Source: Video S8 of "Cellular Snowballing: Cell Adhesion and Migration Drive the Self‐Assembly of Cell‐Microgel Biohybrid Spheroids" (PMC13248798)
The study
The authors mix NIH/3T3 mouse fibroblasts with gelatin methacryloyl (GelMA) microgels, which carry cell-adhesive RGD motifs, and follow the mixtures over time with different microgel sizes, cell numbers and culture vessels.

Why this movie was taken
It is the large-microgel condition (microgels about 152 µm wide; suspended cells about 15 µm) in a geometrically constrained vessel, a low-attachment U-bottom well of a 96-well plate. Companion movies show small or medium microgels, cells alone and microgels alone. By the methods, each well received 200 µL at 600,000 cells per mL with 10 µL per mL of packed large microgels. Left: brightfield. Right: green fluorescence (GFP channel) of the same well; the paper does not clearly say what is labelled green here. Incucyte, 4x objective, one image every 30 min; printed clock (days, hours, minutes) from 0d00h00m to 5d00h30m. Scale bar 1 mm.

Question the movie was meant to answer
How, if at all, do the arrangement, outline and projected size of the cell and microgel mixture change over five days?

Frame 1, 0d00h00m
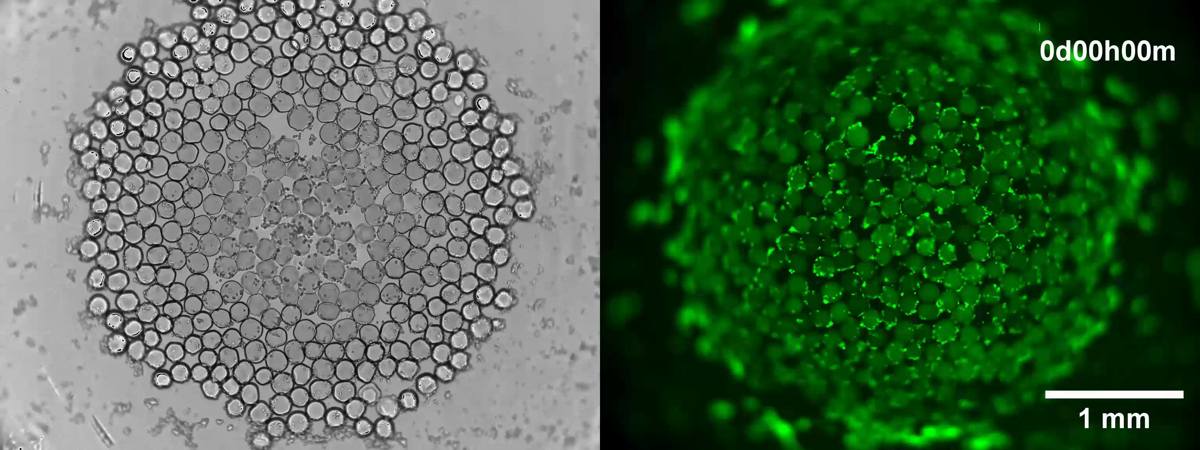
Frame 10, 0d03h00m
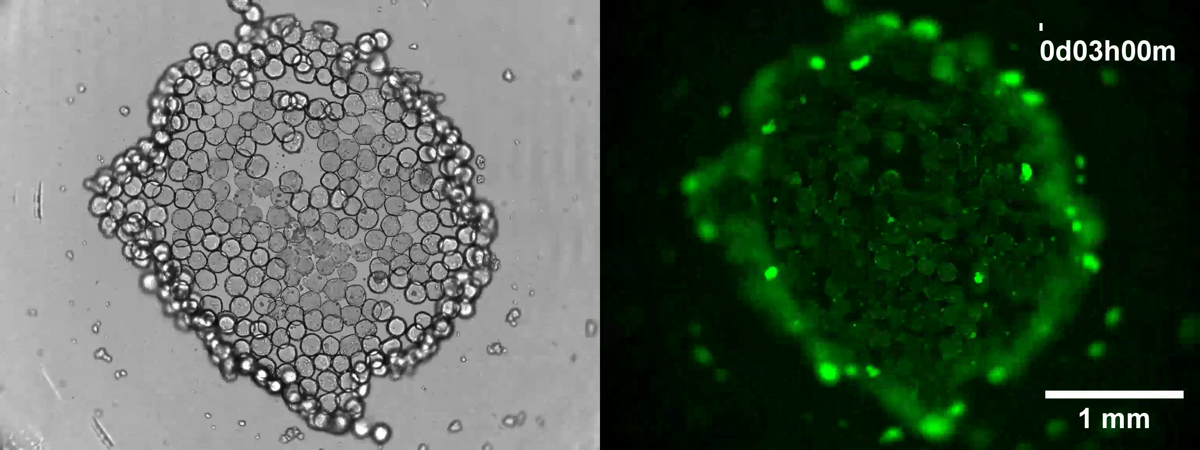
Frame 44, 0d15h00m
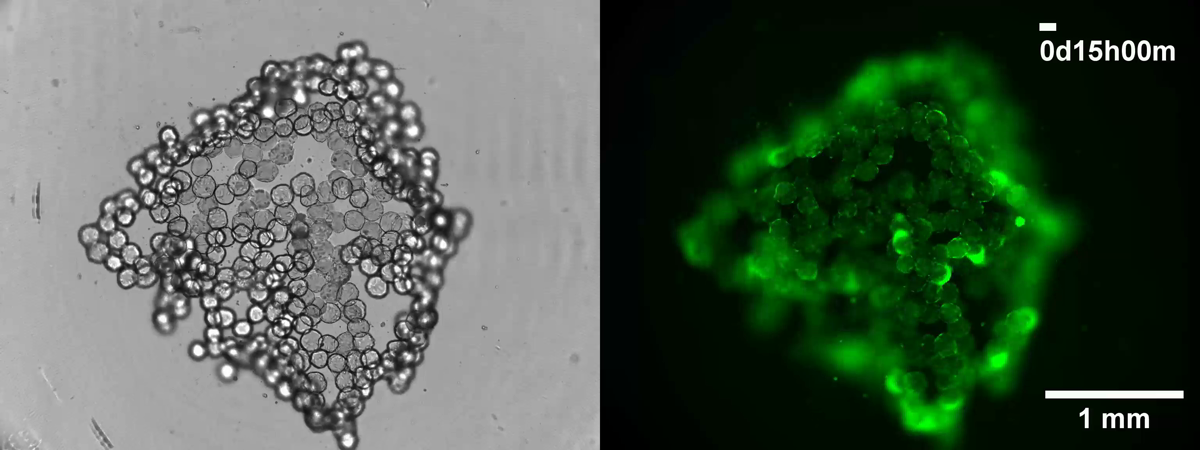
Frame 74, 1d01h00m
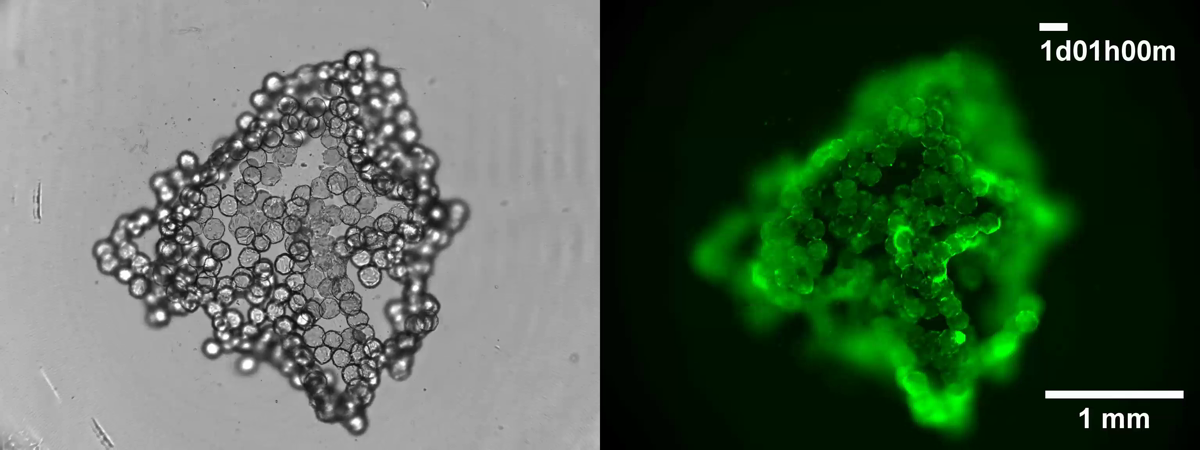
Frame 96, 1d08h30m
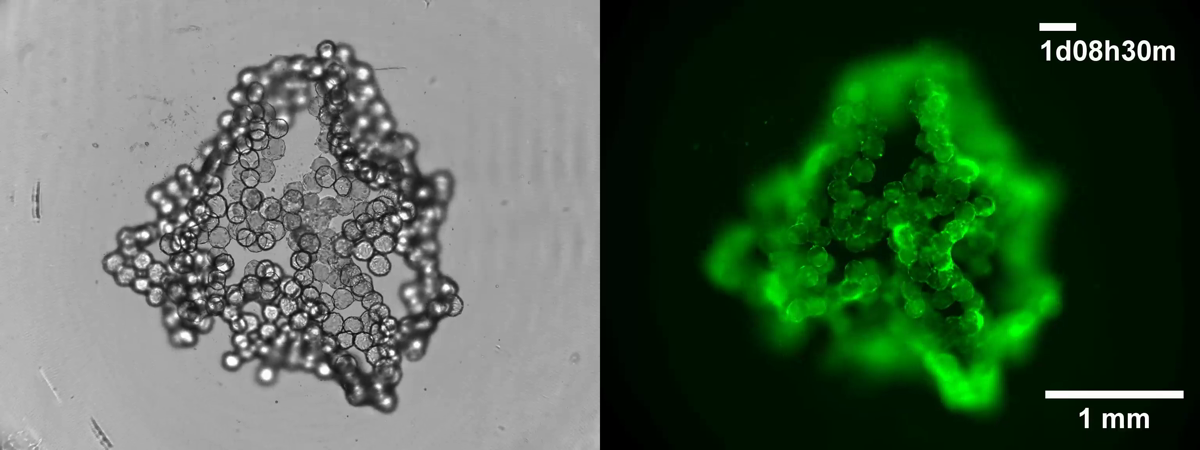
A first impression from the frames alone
The bed cracks open inside while its outline contracts. Seen: at 0 h the interior is nearly filled with beads and has only small openings. By 3-6.5 h an arc-shaped bead-free band lies between the top rim and the core, and by 10-15 h another space separates the central strand from the right rim. A linked bed that shrinks evenly should close its gaps, so these openings resemble tensile failure where the rim pulls away from a sparsely bridged or stationary core. They precede the later strands, holes and lobes, so the early crack pattern may set the final shape. The mechanical reading is inference.

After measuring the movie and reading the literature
Shrinking cell-and-bead sheet opens gaps inside
In this one well, a disc of gel beads joined by fibroblasts shrinks over the first hours, yet two openings grow just inside its rim because neighbouring parts move by different amounts; why they part is untested.

What cannot be settled comes first. There is one large-bead well, no matched cell-free well, and no view of cell bridges or force. Tearing under tension is therefore an inference.

What is seen is sound. A disc of fibroblasts and gel beads shrinks from 8.8 to 5.2 mm2 by 15 h. Between 3 and 6.5 h two openings grow inside it, one below the top rim and one beside the right rim. Of 254 close bead pairs followed, the typical pair moves slightly closer; only four stretch beyond 1.5 times, two of them at the right opening and none across the top. At the top the evidence is that rim and core groups, not touching at the start, move from 42 to 58 px apart. Total open space does not clearly rise: small gaps close while chosen ones grow.

The proposed motion is partly wrong. At the top, rim and core travel inward together, then the rim stalls and recoils slightly while the core edge retreats further. The core is not a fixed anchor. At the right, a rim-side cluster does step away from a nearly still group around 3 h, but moves back left later.

Other wells give mixed support. The medium-bead well has large openings by eye, but tracking shows widening at one of two measured sites; its top opening forms mostly in the first hour and does not widen after that. Settling could contribute then, since the cell-free medium-bead well also moves early before becoming still. That cell-free well shows no tears, but is a much fuller bed. The small-bead well was judged by eye only.

The right opening can be followed by eye into the late hole, although its area fluctuates; the top one closes. One of two is no test of prediction.

The figures opened in the source paper give size, roundness, nuclei and small-scale void space, not tearing; other figures were not viewed. The nearest known work is smooth muscle sheets that open holes by their own contraction. What remains new is this bead-level case in one well. The useful test is replicate large-bead wells with matched cell-free beads, varied cells per bead and a myosin inhibitor, scored for gaps at 3-8 h and holes at day 5.

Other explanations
1. Existing packing gaps uncovered or enlarged by rearrangement, without fracture (about 20%). For: small openings at the top site at frame 3; S7's top opening already 0.066 mm2 at frame 1 and not widening later; pair 51-375 starts overlapped. Against: non-overlapped pair 176-375 parts from 24 to 39 px.
2. Settling down the curved well (about 10%). For: S10 moves 31 and 17 µm (median) in its first two sampled steps, the period when S7's top opening forms. Against in the main well: openings grow at 3-6.5 h, when S10 moves 1-5 µm between samples. S10 is not matched for bead size or amount.
3. Rim folding out of the plane (about 10% as main cause, likely a contributor). For: rim blurs and brightens, core-lip beads stack. Against: clear floor between the lips. Focus was not quantified.
4. Handling jolt: not excluded for the frame 9-11 step at the right; widening continues afterwards.
5. Drift and repeated frames: rejected.

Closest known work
Nearest, opened by passages: PMC10008632. Smooth muscle cell sheets open holes by their own contraction, modelled as brittle fracture of a viscoelastic material, then retract into clusters. Same: contracting cell sheet opens holes while gathering. Differs: attached cell layer without beads. What is left as new: timed bead separation at two sites in one shrinking, unattached cell-and-bead disc.
Abstracts only: PMC11525174 (monolayer rupture strength), PMC13469578 (model of hole formation).
Searches on microgel or microcarrier assemblies tearing gave no match in titles or openings.
PMC13248798 (source, passages read): same movies, tears not described in what was read.

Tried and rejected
First segmentation took in debris; replaced by a check, unusable as outline after about frame 118. One whole-bed affine fit leaves 8 px residual by frame 20. The frame-6 tracker kept 110 of 360 beads; replaced by a check. S7 coarse tracking had only 4 and 2 patches and none at the bottom; repeated with denser seeds, where the upper-right S7 site still had no usable tracks. Withdrawn from the first report: that S7 repeats the finding outright, that neighbour loss is shown at the top, that pair 51-375 began simply in contact, and a 4-5 px shift (it is 6 px vertically). Pair 40-68 was set aside as overlapped; 51-375 has the same weakness, so 176-375 is now given with it.

